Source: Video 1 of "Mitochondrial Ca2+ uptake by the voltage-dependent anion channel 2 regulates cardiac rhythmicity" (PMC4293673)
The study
The authors work with the zebrafish mutant tremblor, which lacks a heart-specific sodium-calcium exchanger (NCX1h) that removes calcium from heart muscle cells. They screen chemicals for effects on the heartbeat of mutant embryos and look for the protein target of one compound, efsevin.

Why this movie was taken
It is the wild-type reference for a set of heart movies at the same age (wild type, tremblor, and each with efsevin). It shows the heart, which has an atrium and a ventricle, of one live wild-type embryo at 2 days post fertilization (2 dpf), with no compound mentioned. Single panel that looks like transmitted light in natural colour; no fluorescent marker is evident, so colour does not report a molecule. There are 360 frames of 960 by 540 pixels. No clock, scale bar or labels are visible in the frames supplied. The paper gives 30 frames per second for its GFP heart videos; whether that applies here is not stated.

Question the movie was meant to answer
How do the atrium and ventricle of a wild-type embryo move over time at this age?

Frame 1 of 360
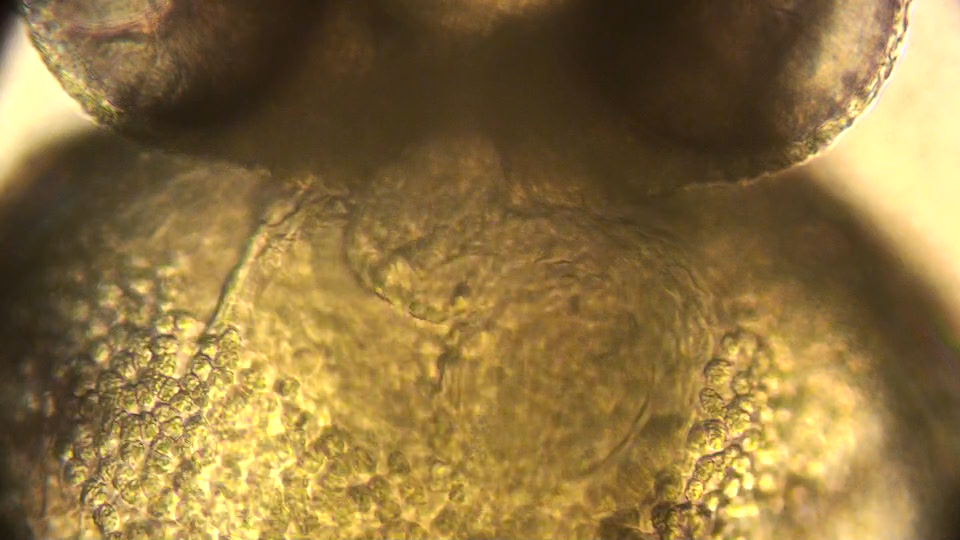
This embryo's heart is a two-chambered pump lying over the yolk just behind the head, and the view appears to be ventral, with the two eyes in front and granular cells or yolk-like material flanking the heart. At 2 dpf, pacemaker cells at the atrial inflow normally start each beat; excitation crosses the atrium, slows at the atrioventricular canal, then spreads through the ventricle, so the atrium fills the ventricle before the ventricle ejects. In each cardiomyocyte, calcium entry and release from the sarcoplasmic reticulum drive contraction. Relaxation requires that calcium to be pumped back into the store or exported, partly by NCX1h, the exchanger tremblor lacks. This wild-type embryo therefore shows what coordinated beating looks like when calcium clearance is intact.

The large, thin-walled rounded chamber, bounded by a curved edge on its outer side, is probably the atrium, on the embryo's left. The smaller chamber with the sharper, thicker border nearer the midline and head is probably the ventricle. The atrium's broad outline suggests it is filled, and the ventricle may be nearer its contracted state, but one frame cannot establish the phase; successive changes in the two walls will.

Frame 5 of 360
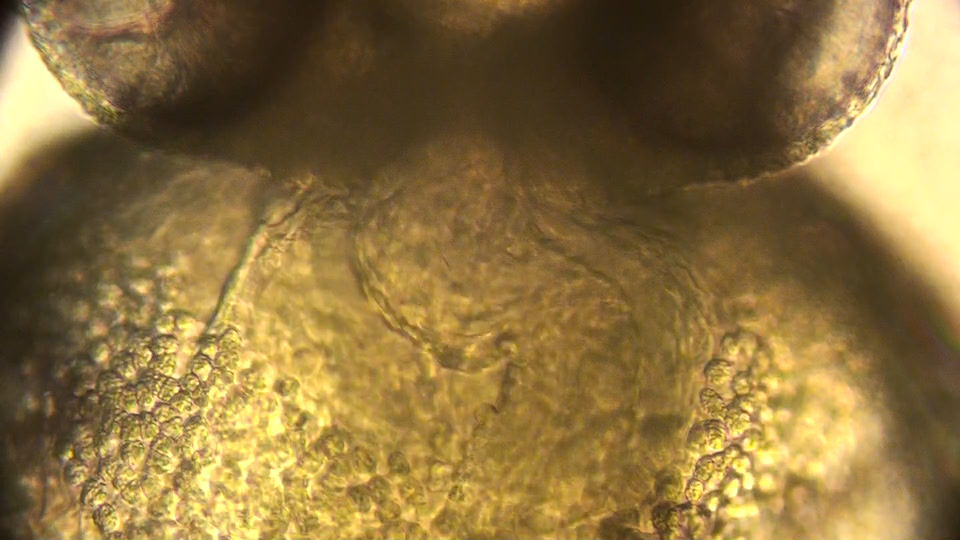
The atrium contracts and fills the ventricle, the first half of a heartbeat. Its rounded outer wall draws inward and the wall nearest the midline shifts toward the embryo's left, so the chamber narrows. Over the same frames the ventricle's tip is pushed out toward the yolk, and its compact outline becomes a longer, broader pouch. The opposite changes support the earlier chamber identification and phase guess: a filled atrium and a nearly emptied ventricle at the start.

The squeeze crosses the atrium as a quick wave rather than everywhere at once. The tailward far wall is drawn in most by about frames 3–4 and is already moving back out at frame 5, while the midline wall near the canal is still fully displaced. The tail-end cells have probably been excited first, with calcium rising and shortening them in sequence toward the canal, although tilt could exaggerate the offset. The ventricular cells have probably cleared enough calcium to relax and stretch. The delay at the atrioventricular canal would give this filling time, although neither calcium nor electrical activity is visible. The interval would be about 0.13 s at 30 frames per second, but that rate is unconfirmed here.

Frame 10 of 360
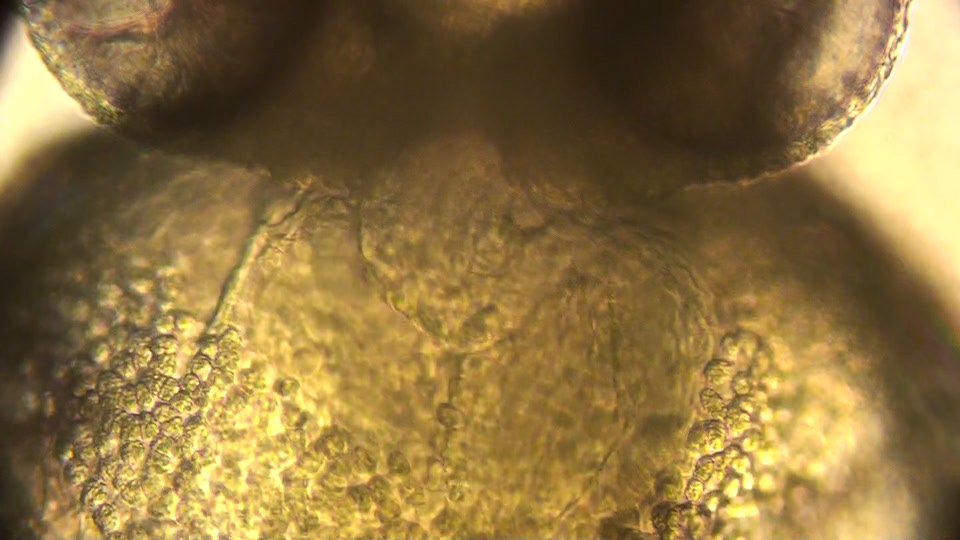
The heartbeat passes to its second half: the ventricle contracts and ejects while the atrium relaxes and refills. The atrium changes first. Its midline-side wall, carrying a small round cell-like body, moves back toward the embryo's right from the first steps and slows by the end. The ventricle's tip holds or still edges out until about frame 7, then withdraws steadily toward the head as the side wall pulls in, leaving a smaller, tapering pouch that is still shrinking at the end.

This order fits the excitation having crossed the slow atrioventricular canal, so that calcium now probably rises in the ventricular cells while atrial cells clear theirs. The border near the presumed canal is drawn toward the ventricle before the tip recedes, perhaps because contraction starts there, although passive pulling by the relaxing atrium could look similar. New lines within the atrium may be wall folds, so I cannot say how full it is. Valve closure and blood flow are not resolved.

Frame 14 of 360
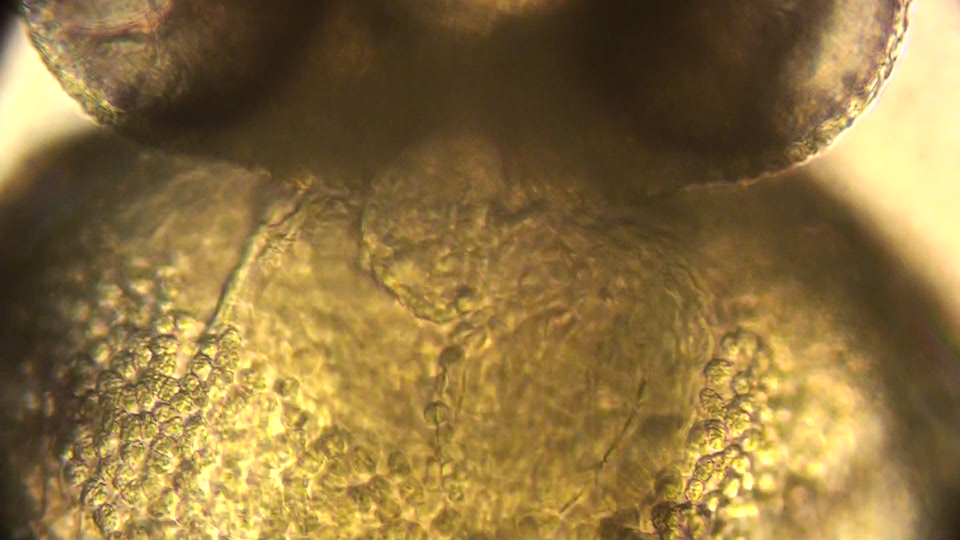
The ventricle completes most of its ejection while the atrium keeps filling. The ventricle's tip withdraws toward the head and the embryo's right, leaving a smaller, rounder chamber. Its wall now appears thicker and more granular, as expected when shortening cardiomyocytes crowd around a shrinking lumen. The tip's retreat slows at the end, and the side wall nearer the head, drawn in most at about frame 11, has begun to edge outward, suggesting the chamber is near its smallest size.

The atrium widens both ways: its midline wall edges toward the embryo's right and a line on its far side moves outward. Returning venous blood probably stretches its relaxed cells, and the shrinking ventricle may help by drawing on the canal region, where oblique folds lengthen. Backflow from the ventricle, reported through the still valveless canal at this age (PMC2773122), could also contribute. A second round body on the atrial wall becomes clear as the ventricle's tip withdraws. It could be a bulging wall cell or an attached cell; the frames do not decide.

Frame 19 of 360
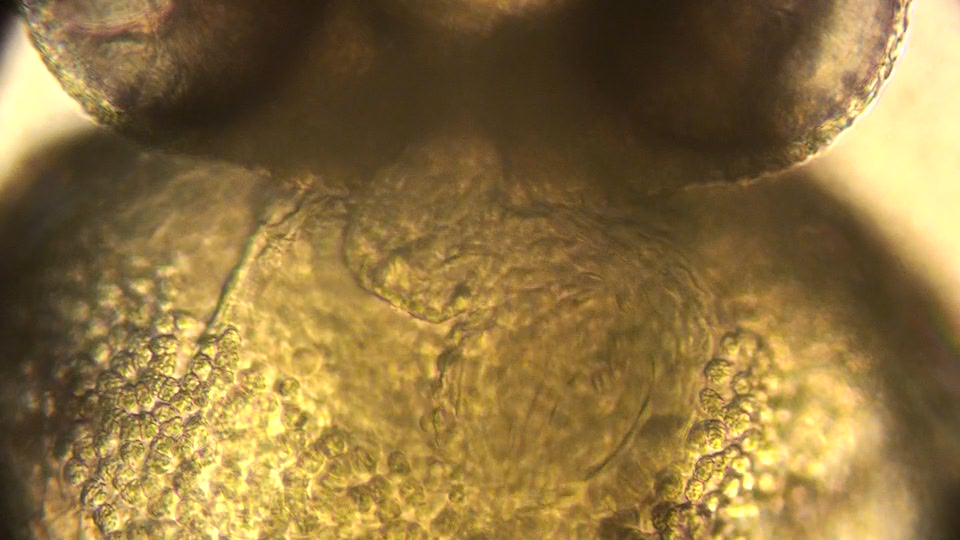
The ventricle passes from ejection into early relaxation while the atrium tops up, and by the last frame the next atrial contraction is starting. The ventricle's side wall bulges steadily toward the embryo's right, slightly beyond where it stood when the chamber was full, while its tip stays nearly still and withdrawn. The ventricle thus becomes short and round rather than simply small. Ventricular cells are probably now clearing calcium into their stores and, partly through NCX1h, out of the cell, letting the compressed wall spring back, although the filling atrium could also push or rotate the chamber. A smooth outer ventricular border also separates from a granular inner band, possibly the wall's layers becoming distinguishable as it loosens.

Fine streaks within the atrium drift headward toward the canal while its walls barely move, so they are probably incoming blood cells. On the last step the atrium's tailward corner rounds up and draws headward, and the lower round body on its midline wall shifts and softens while the wall near the canal holds still. Contraction therefore appears to begin at the end where blood enters.

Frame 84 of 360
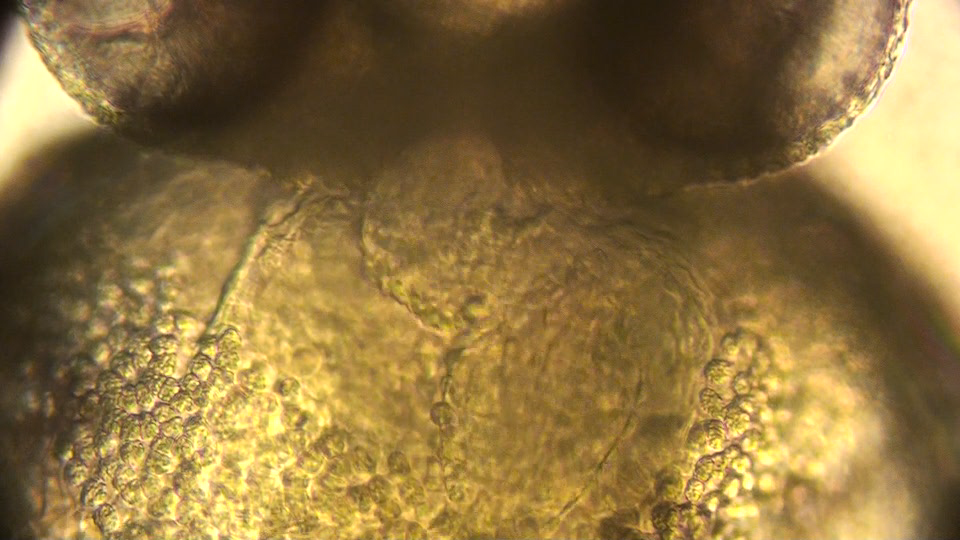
The heart sustains the same coordinated beat over this interval, with no visible drift in chamber size or order of contraction. The current frame catches the ventricle late in ejection, while the atrium refills. In the latest beat, the atrium empties in a brief, blurred movement that leaves the ventricle broad and smooth-walled. The atrium then begins to recoil before the ventricular tip withdraws, and its refilling continues as the ventricle shrinks. One atrial contraction is followed by one ventricular contraction, as expected with intact conduction.

The beat repeats after about 18 frames, which would be near 100 beats per minute at the unconfirmed 30 frames per second; that agrees with 1.7 Hz reported for control embryos at 48 hours (PMC2773122). Both chambers relax fully enough to repeat their stroke, so cardiomyocytes are probably clearing calcium before each new excitation; tremblor hearts are known to lose this coordination (PMC8416314).

The round body on the atrium's midline wall returns to the same site, so it is probably a wall cell or firmly attached cell, not circulating blood.

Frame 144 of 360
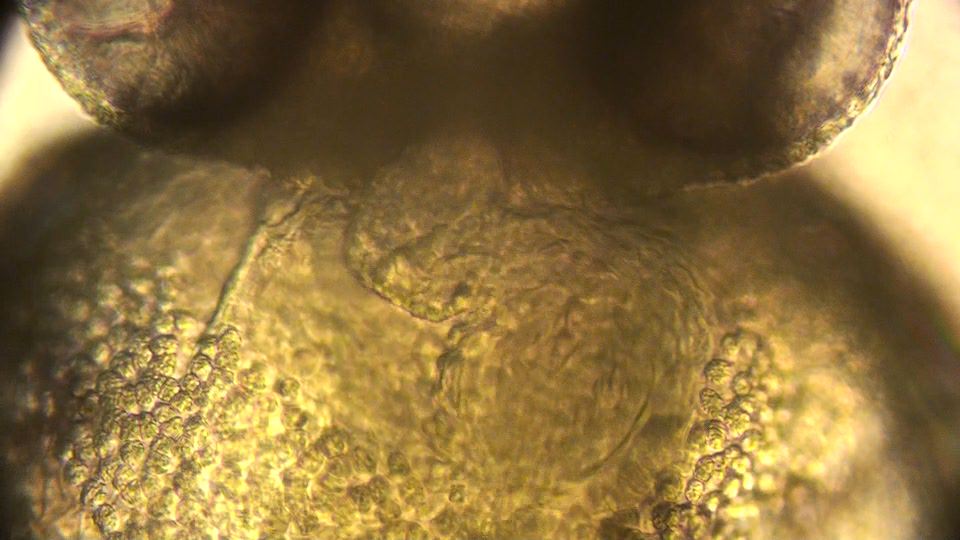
The heart keeps its atrium-then-ventricle beat, with no lasting change in chamber size or stroke. A matching point of ventricular ejection recurs about 53 frames after frame 84, consistent with three beats of just under 18 frames, so the pacemaker's rhythm stays regular. Both chambers return to nearly the same outlines, which suggests that the cardiomyocytes clear enough calcium between beats to avoid progressive loss of relaxation.

The current frame probably catches the next atrial contraction starting. The atrium's tailward end rounds up into a tight arc and the lower round body on its midline wall blurs, while the wall near the canal has barely moved. The ventricle is short and round: its tip is still withdrawn, but its side wall has already bulged back out. Shortening that starts tailward fits excitation from pacemaker cells at the inflow, where contraction begins in other wild-type zebrafish embryos (PMC3473062), although a shift in focus could exaggerate the local change. Short streaks inside the filled atrium drift headward just beforehand, again as blood entering from the tail end would.

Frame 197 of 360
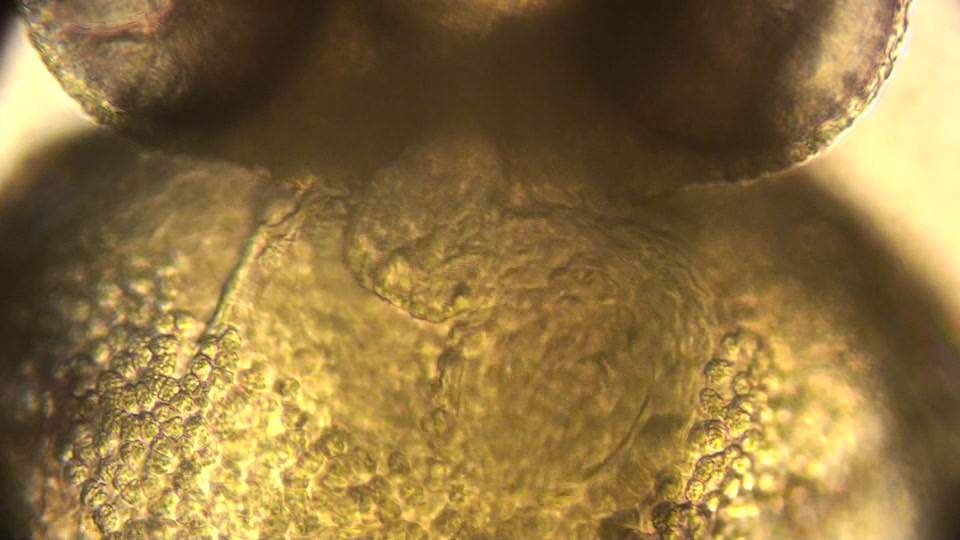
The heart repeats the same beat with its two chambers still in step. The current frame returns almost exactly to the state at frame 144, 53 frames earlier, and so again fits three beats of just under 18 frames. The ventricle is again small and granular, and the atrium full, so neither chamber shows progressive dilation or incomplete relaxation. Pacemaking and calcium clearance are probably steady.

The atrium's tailward end again rounds up and its lower round body softens while the wall near the canal stays sharp. Because this recurs at the same phase, it is part of the beat, which supports contraction starting near the inflow, though out-of-plane motion could still contribute.

In the latest beat, the atrium empties within about four frames, whereas the ventricle takes longer to eject. The walls return to the same places, but the short streaks inside the atrium do not, which favours moving blood cells over fixed wall folds for at least some of them.

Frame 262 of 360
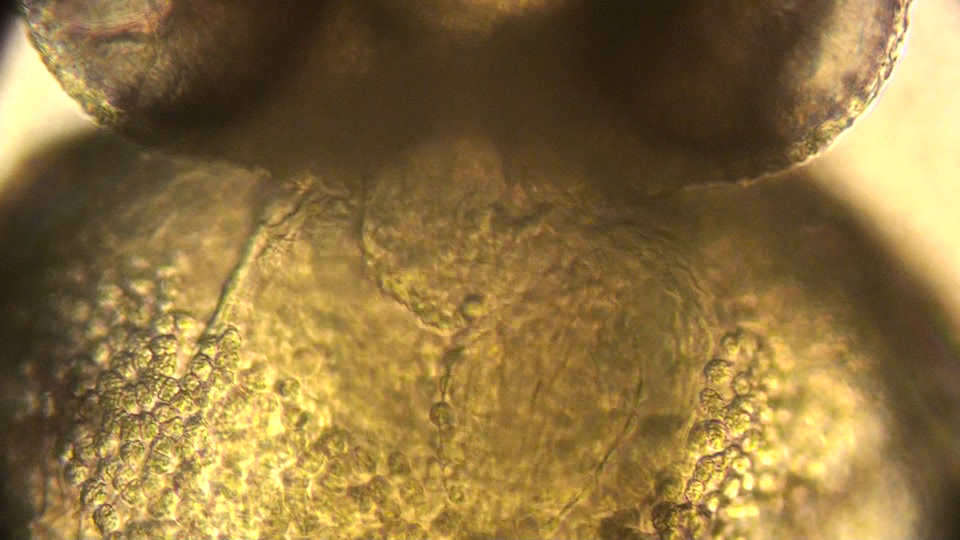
The heart keeps its regular atrium-then-ventricle beat with no sign of tiring. The current frame catches late ventricular ejection as the atrium refills, and both chambers regain nearly the same outlines they had one beat, about 18 frames, earlier. The beginning of atrial contraction seen at frame 197 recurs about 54 frames later, so rhythm and relaxation hold steady, as expected if cardiomyocytes keep clearing calcium between beats.

In this beat the atrioventricular junction changes shape too. When the ventricle is fullest, an oblique border on the canal's head side stands out, widely separated from the opposite border, as if the passage were a funnel; the border becomes indistinct as the ventricle shrinks. This may reflect the canal opening and narrowing, though tilt of the wall could also do it. At 2 dpf, zebrafish still lack valve leaflets, which form from about 72 hours (PMC8794269), and blood flows back through the canal for roughly a third of each cycle in other embryos (PMC2773122), so narrowing here would only limit leakage. A small dark round body reappears beside the junction with each ejection, so it is probably a bulging wall cell.

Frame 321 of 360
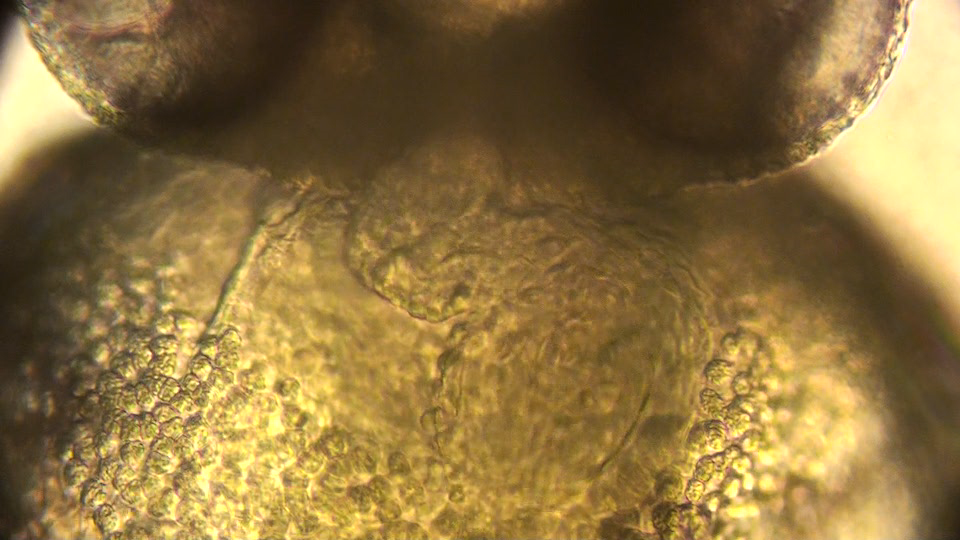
The heart is still converting each atrial beat into one ventricular beat, with no loss of rhythm or stroke. It ends this interval with the atrium full and the ventricle short and round, its tip withdrawn and its side wall bulged outward, as it was 18 frames earlier. The same phase at frame 197 lies 124 frames back, which fits seven beats of about 17.7 frames. Pacemaking and conduction therefore remain steady, and diastolic calcium probably is not building up enough to impair relaxation.

In the latest beat, the atrial midline wall recoils while the ventricle is still broad; the ventricle then shrinks over several more frames. This offset fits a conduction delay at the canal. Sparse streaks in the atrium after it contracts become plentiful late in refilling and drift headward from the tail end, more slowly as they near the canal, which supports incoming blood cells, although motion blur may hide some earlier.

A second line inside the midline wall reappears late in filling, perhaps a fold or the endocardial layer. The softened lower round body and rounded tailward end probably mark the next atrial contraction.

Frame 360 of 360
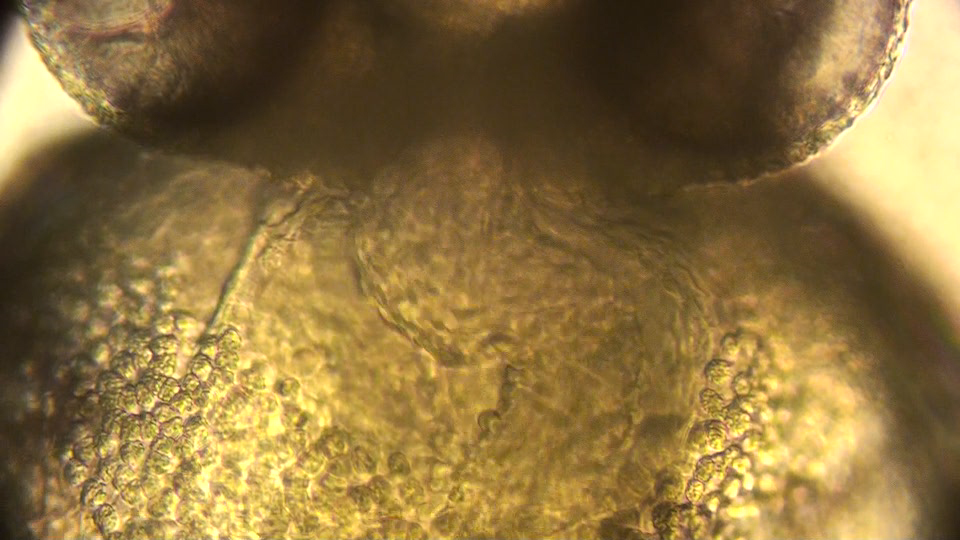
The heart ends the movie as the atrium finishes driving blood into a relaxed ventricle, nearly the same state as one beat, 18 frames, earlier. It resembles the first atrial contraction, at frames 4–5, and that gap fits 20 beats of about 17.8 frames, so the pacemaker has kept its rhythm throughout.

In the latest beat, the atrium recoils while the ventricle is still broad, and the ventricle's tip then withdraws over roughly eight frames. The ventricle next refills its shape in two steps. Its side wall bulges out first, before the atrium squeezes; then, as the atrial midline wall sweeps toward the embryo's left, the tip is driven tailward and the side wall draws slightly in. Atrial contraction thus lengthens an already rounded chamber, and probably supplies much of its blood, though outlines alone cannot divide early from late filling. The ventricular wall changes from a thick granular mass to a thin band, as expected when relaxed cardiomyocytes are stretched. Atrial streaks thin out even where the walls are sharp again, which supports blood cells leaving.

This wild-type heart therefore keeps a one-to-one beat with full relaxation. Intact calcium clearance, including through NCX1h, probably permits this, although calcium itself is not visible.

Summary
The atrium and ventricle work as serial pumps: the atrium fills the relaxed ventricle, which then ejects while the atrium refills. The atrium draws in by frame 5, from its tail end toward the canal, as the ventricle lengthens and broadens. Ejection is under way at frame 10 and nearly complete at frame 14. By frame 19 the ventricle's side wall has bulged back out and the next atrial contraction is starting. This cycle repeats through frame 360: about 20 cycles averaging 17.76 frames, each within roughly 0.7 frame of that, without a missed beat or lasting change in excursion. That is about 0.6 s, or 100 beats per minute, if the movie plays at the unconfirmed 30 frames per second, and agrees with 1.7 Hz reported at 48 hours (PMC2773122).

Pacemaker cells at the inflow normally start each beat, and slow conduction through the atrioventricular canal separates the two contractions. Calcium shortens the cardiomyocytes; its return to stores and its export, partly by NCX1h, let them relax. The regular movement fits that mechanism, but calcium and voltage were not measured. Streaks, probably blood cells, drift headward through the filling atrium toward the canal; flow through the canal itself is not resolved.

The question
The atrium and ventricle contract alternately, one atrial beat for each ventricular beat, at a steady rhythm. Frames 1–19 show the sequence: atrial emptying, ventricular ejection with atrial refilling, early ventricular relaxation, then the start of the next atrial squeeze. Matching states at frames 144, 197 and 321 and the similarity of frames 4–5 and 360 show that it persists; the whole-movie kymograph supports its regularity.

The movie answers the question clearly for order and rhythm in this embryo. It answers only partly for absolute rate and pumping strength, because frame rate and scale are missing and chamber identities rest on anatomy. One embryo cannot show normal variation, although the set's efsevin-treated wild type beats at a similar 17.5 frames. NCX1h's role needs the tremblor comparison: in that movie heart motion repeats itself much less faithfully from cycle to cycle.

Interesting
Round bodies ride on the atrium's midline wall and return each beat (frames 14, 84, 262; displaced at 360). They are probably wall or attached cells. Epicardial precursors are unlikely, because epicardial cells cover the ventricle first and were found on the atrium only at 120 hours (PMC4048602). Confidence in attachment is moderate, in identity low. Imaging tcf21 or wt1 reporters alongside a myocardial marker would test this.

The atrium's tailward end rounds up before the wall near the canal moves (frames 19, 144, 197, 321), and is already re-expanding while the canal side is fully drawn in, about two frames later (frame 5). This could reflect excitation spreading from inflow pacemaker cells, as reported for contraction in other embryos (PMC3473062). Confidence is high that the sequence recurs, but only moderate that it maps activation, since tilt could contribute. Fast voltage or calcium imaging in three dimensions would decide.

The ventricle's side wall reaches its outermost position before atrial contraction (frame 19); the atrial squeeze then mainly drives the tip tailward. This could mean early elastic recoil followed by atrial filling, or a chamber rotated by the swelling atrium. Confidence is high for the movement, low for the cause. Volumetric imaging with labelled blood cells, while pacing at different rates, would test it.

